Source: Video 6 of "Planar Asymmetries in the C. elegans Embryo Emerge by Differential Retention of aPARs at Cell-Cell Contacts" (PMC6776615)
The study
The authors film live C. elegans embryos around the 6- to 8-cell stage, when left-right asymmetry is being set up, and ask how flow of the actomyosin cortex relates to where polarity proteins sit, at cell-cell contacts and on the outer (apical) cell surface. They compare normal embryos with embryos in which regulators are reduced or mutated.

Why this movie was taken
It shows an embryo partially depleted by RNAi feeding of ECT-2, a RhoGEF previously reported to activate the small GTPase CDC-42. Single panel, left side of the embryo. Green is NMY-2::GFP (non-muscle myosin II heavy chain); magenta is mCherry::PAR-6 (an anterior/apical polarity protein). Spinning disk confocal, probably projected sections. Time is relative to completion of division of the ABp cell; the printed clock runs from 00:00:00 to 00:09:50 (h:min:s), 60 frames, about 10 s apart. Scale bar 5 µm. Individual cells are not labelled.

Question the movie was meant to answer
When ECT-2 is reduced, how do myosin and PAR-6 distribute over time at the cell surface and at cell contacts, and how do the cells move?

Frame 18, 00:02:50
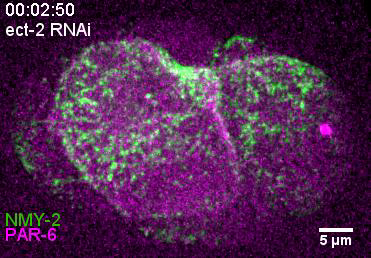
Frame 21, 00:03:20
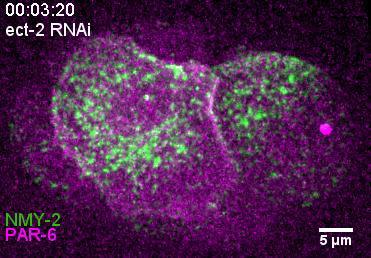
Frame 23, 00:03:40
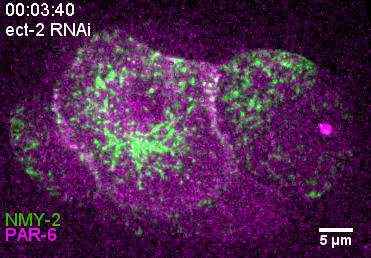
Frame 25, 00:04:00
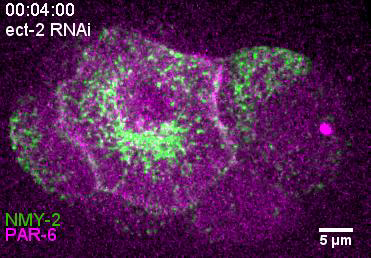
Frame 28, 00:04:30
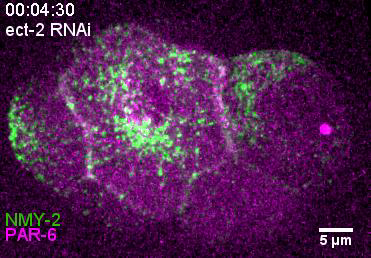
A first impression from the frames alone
A trackable focus moves dorsally in step with the myosin band, so the band may be carried collectively rather than converging on a fixed centre. Seen: between 00:03:30 and 00:04:20 what looks like one focus shifts roughly 3 µm dorsally and slightly posteriorly. The ventral NMY-2 band moves dorsally by a similar amount, so their spacing stays at about 8 µm by eye. The focus begins near the middle of the NMY-2-poor centre and ends toward its dorsal rim. Inference: if the focus is a cortical tracer, this part of the cortex is sliding or rolling dorsally as a sheet. My notes instead read the band's movement as inward contraction toward the centre. Under collective sliding, PAR-6 would collect at the centre only if it turns over or is retained there.

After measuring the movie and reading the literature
Myosin band and spot move during inward flow
In one worm embryo with less ECT-2, a bright spot and the myosin band below it both move toward the embryo's back for about 50 seconds, but the cell surface is also drawing inward, so the band is not simply riding on a rigid sliding sheet.

The first reader saw a spot in the myosin-poor centre of ABpl move dorsally in step with the ventral myosin band, and asked whether that cortex slides as a sheet instead of contracting inward. All counts here are one spot, one cell, one ect-2 RNAi embryo.

The observation holds. A single saturated NMY-2 spot, usually with PAR-6, is linked through frames 18-28. From frame 22 to 27 it moves 2.5 µm dorsally and 1.9 µm posteriorly; the band centroid also moves 2.5 µm dorsally, keeping about 8.1 µm of spacing. Other band measures give 1.3 to 3.5 µm, so the match depends partly on using the centroid. A fixed bead shows no stage drift.

The interpretation holds only in part. Velocimetry, checked on synthetic motion, gives divergence near -0.9 per minute in these frames. The gsk-3 embryo, where the paper reports loss of flow, gives -0.61 to +0.34 in seven windows, so the method has a weak negative baseline, but ect-2 exceeds it in frames 22-27. The band's cortex moves about 3.8 µm dorsally while the dorsal rim is nearly still. Rigid sliding would not do this, although the rim and wall measurements are noisy. The field also carries a common dorsal-posterior displacement (60% of squared motion).

Whether that displacement is cortical or belongs to the whole cell is not settled. Cell contacts shift 1.9 to 3.4 µm dorsally, but the outlines only -0.4 to +1.0 µm. If the contacts are right, the spot hardly moves in the cell's own frame and the band does approach the centre.

The spot's status as a tracer is untested. It appears to outrun its masked surroundings dorsally, but those correlations overlap their null. Its persistence, and absence in three other movies with the same detector, would suit a vesicle or midbody remnant (midbody remnants in early embryos carry NMY-2), but the projection gives no depth. PAR-6 collects anterior-ventral of the spot.

Strong convergence appears in 3 of 3 other embryos expected to show it. The paper already reports centripetal, anisotropic flow, fastest from posterior and ventral contacts, and a later ventral phase; here motion turns ventral after frame 28. Figures S4, S5 and 5F give stills, domain position and intensities for ect-2, with no velocity plot.

Verdict: a correct observation, overread as an alternative to convergence. The flow is the paper's own result and the spot is probably incidental.

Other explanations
(1) Pure rigid sliding or rolling of the cortex (about 10%). For: constant centroid spacing, large translation share. Against: divergence exceeds the gsk-3 control, band cortex outruns the dorsal rim. (2) Convergence on a fixed ring centre in the cell's own frame, with whole-cell or embryo movement giving the shared part (about 20%). For: contacts and posterior neighbour (3.4 µm) move dorsally; after subtraction the focus could be nearly still. Against: outlines barely move, fitted stagnation point off-centre; the neighbour may have its own flow. (3) Focus identity: subcortical body such as a vesicle or midbody remnant (about 50%; compatible with any of the above). For: compact, at least 100 s, none in three other movies, dorsal step larger than the masked surroundings (2.5 against 0.7-1.0 µm for three window sizes). Against: posterior step agrees (1.9 against 2.1-2.65 µm) and frames 17-21 agree roughly; focus-window correlations (0.32-0.52) overlap their null (0.29-0.47), so the dorsal mismatch is weak evidence. (4) Successive particles (about 5%): the gap-free track speaks against it.

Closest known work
Nearest, opened in passages: PMC6776615 (source). Same: centripetal ABpl flow with a dorsal-ward stream from the ventral contact, ect-2 domain shifted posteriorly. Left as new: only a divergence/translation split and one spot's path in one ect-2 embryo. PMC3583717 (opened in passages): NMY-2 foci flow from periphery to apical centre while PAR-6 accumulates, in Ea/Ep at a later stage. PMC5087666 (opened in passages): NMY-2-labelled midbody remnants are released and phagocytosed in early embryos; bears only on what the focus might be. PMC7394549 and PMC4269833 (abstracts only): chiral flows in AB divisions and zygote.

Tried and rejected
Against my reading: gsk-3 divergence is negative in six of seven windows, so a small negative value alone proves nothing; ect-2 frames 17-20 give only -0.33 in the common setting against -0.75 earlier (15 and radius-dependent). Regional correlations for rim and walls overlap null. Whole-cell proxies disagree. The dorsal-rim row in the focus column (84 to 67) disagrees with PIV of the wider rim, so I do not claim the focus closes on the rim. Also: ring-hole extents too noisy; first PIV hit its ±8 px limit and was redone; null in a check had high chance correlation; focus before frame 17 ambiguous; PAR-6 patch centroid noisy, anterior-ventral of the focus. Failed bead measurements in checks used a crop that missed or cut the bead; a check replaces them. My first draft stated fixity of the bead by eye and did not have the gsk-3 control.

